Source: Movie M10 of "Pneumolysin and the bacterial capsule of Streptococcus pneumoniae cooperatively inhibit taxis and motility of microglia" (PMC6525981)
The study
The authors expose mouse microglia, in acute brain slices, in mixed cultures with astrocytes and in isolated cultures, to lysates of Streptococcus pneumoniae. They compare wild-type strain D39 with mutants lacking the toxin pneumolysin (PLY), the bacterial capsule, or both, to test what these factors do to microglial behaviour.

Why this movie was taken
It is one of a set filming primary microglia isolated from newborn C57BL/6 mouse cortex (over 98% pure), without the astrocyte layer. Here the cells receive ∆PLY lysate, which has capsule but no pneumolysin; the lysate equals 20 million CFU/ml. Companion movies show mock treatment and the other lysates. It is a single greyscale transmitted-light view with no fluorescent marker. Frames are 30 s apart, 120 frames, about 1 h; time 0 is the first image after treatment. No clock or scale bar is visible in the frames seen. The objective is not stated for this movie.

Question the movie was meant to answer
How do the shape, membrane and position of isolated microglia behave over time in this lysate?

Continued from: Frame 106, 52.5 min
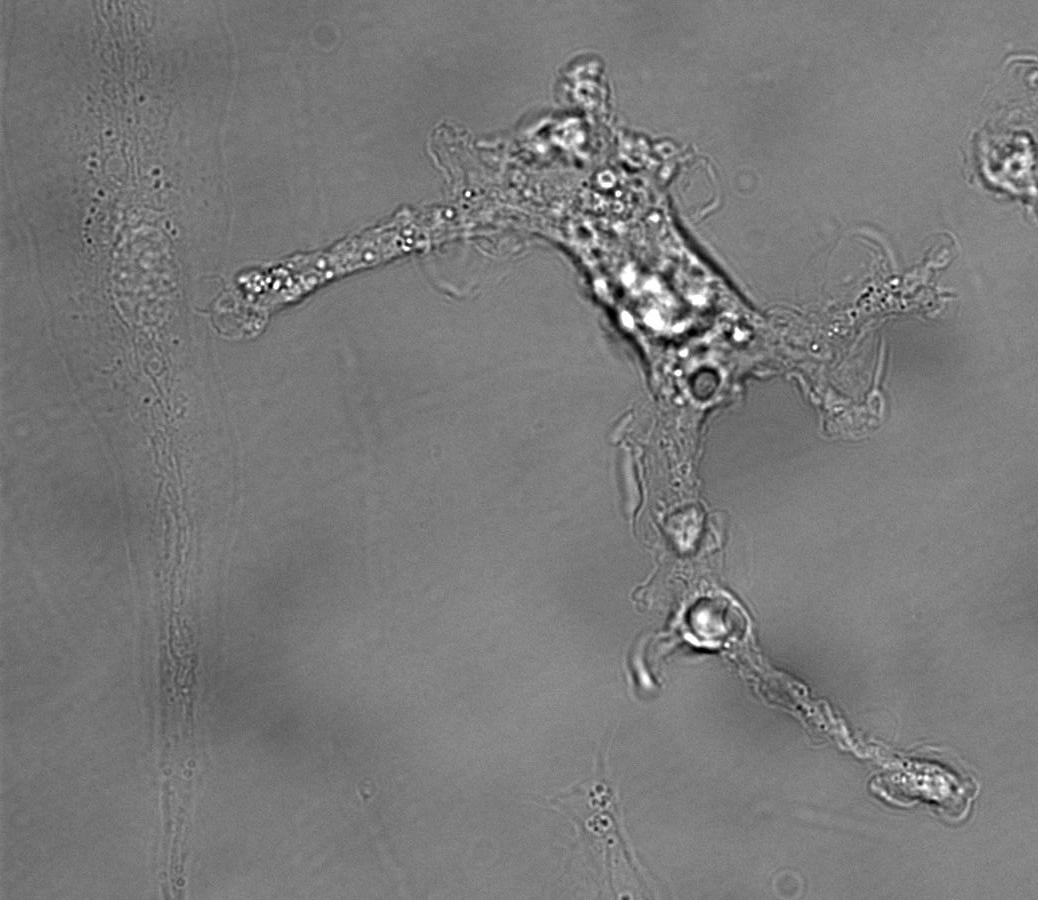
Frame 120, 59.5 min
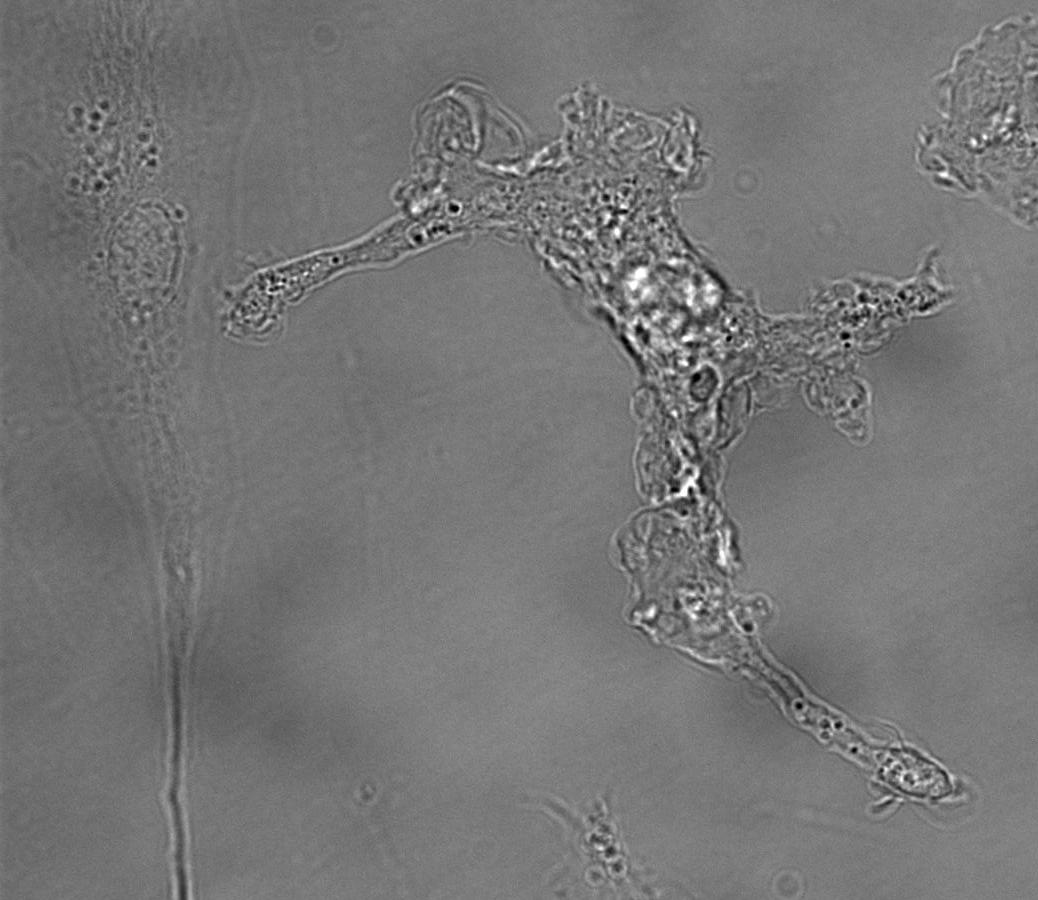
The branched microglia ends the hour with its lower process in its strongest ruffling yet. The cup on that process collapses by 55 min, then new folds swell along it, and by 59.5 min they merge into a broad crumpled sheet, probably rebuilt by Arp2/3-driven actin. Protrusion also switches flanks near the bridging arm: the underside veil folds back against the edge by about 57 min while the opposite flank raises a large looped ruffle. The forked arm's web contracts into a small lobe, and the bridging arm's lamella collapses to a blunt ruffled tip. The vacuole at the body's base persists.

The spindle cell narrows its lower process into a smooth cord. Its vesicle pair is visible again at 53-57 min, smaller and tucked against the nucleus, which fits continued shrinkage. Fine granules cluster above the nucleus; they look larger and darker at 59.5 min only because focus has shifted, so they give no sign of fusion. The arriving cell spreads farther into view behind a scalloped, ruffled margin.

Over an hour, these microglia remodel edges continually around largely stationary bodies without visible lysis. Mock-treated microglia in the companion movie also ruffle for an hour, so what the lysate may add is the large vacuoles, which I do not see forming there.

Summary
Microglia survey by pushing out actin-rich membrane sheets, folding them back and probably swallowing fluid. Here these isolated cells did so for an hour while their main arms and bodies stayed largely in place. The spindle cell spread a lamella along its lower process from 9 min, folded it by 15 min and repeated the cycle at 19-22.5 min. It then ruffled its opposite process by 30 min. Folds repeatedly curled into large vacuoles: in the flat cell by about 10 min, in the spindle cell at 20-22.5, 39 and 41-47 min, and at the branched cell's base by 45 min. The spindle cell's vacuoles rounded up, moved toward the nucleus and shrank, consistent with macropinocytosis. The branched cell raised and collapsed ruffles throughout, webbed its forked arm at 25-30 min and built a broad crumpled sheet on its lower process by 59.5 min. Its bridging arm held contact with the spindle cell until about 27 min, then touched it only intermittently, for example near 37, 40 and 47 min. The flat cell's vacuole-rich body withdrew by 22.5 min, and another cell spread into view late. Rac/Arp2/3-driven actin assembly and actomyosin contraction probably power this remodelling.

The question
In ∆PLY lysate, these microglia keep their overall polarised or branched shape, remodel their membrane vigorously and move their bodies little. The frames at 0, 15, 30, 45 and 59.5 min show the same main arms with different ruffles and veils each time. Position is less fixed at the margins, where the flat cell withdraws and a new cell enters. I saw no lysis or general swelling. The movie answers the descriptive question clearly for two cells, but only partly for the population. Mock-treated microglia also ruffle continually around stationary bodies, so ruffling itself is normal culture behaviour. I saw no large new vacuoles forming in the mock movie, whereas cells in the ∆PLY∆Cps and D39 movies also come to hold large ones. That suggests, from one field per condition, that vacuole formation needs neither pneumolysin nor capsule; it needs counting in more cells.

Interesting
1. Folds shift outward along processes (spindle cell, 15-17.5 min; branched cell, 46-51 min). This could mean travelling actin waves rather than independent ruffles. Confidence is moderate. Kymographs of a live F-actin reporter, with and without Arp2/3 inhibition, would test it.

2. Folds close into vacuoles in three cells, and in the spindle cell these move inward; one narrows by about a third between 45 and 51.5 min. Microglia may be sampling lysate through macropinocytosis. Macrophages do this constitutively, driven by calcium-sensing receptors (PMC4823870), and shrink the vacuoles by exporting ions (PMC9203271). Confidence is good for the vacuoles, moderate for a lysate effect. Fluorescent dextran plus labelled bacterial components would show sealing and cargo; amiloride-type inhibitors should reduce uptake.

3. A thin strand runs between the branched cell's lower process and the flat cell from time 0. It curves and lengthens as the flat margin withdraws and can still be made out at 30 min. At 45 min a spike points toward the flat cell's tapered tip, and by 59.5 min the link is no longer visible. A retraction fibre held at both ends is the likeliest identity, since similar spikes stay behind all along the receding margin; filopodial contact or a tunnelling nanotube remain possible. Confidence that the strand exists is good, but low to moderate about its identity. Membrane and actin labels, electron microscopy and an organelle-transfer assay would distinguish these.

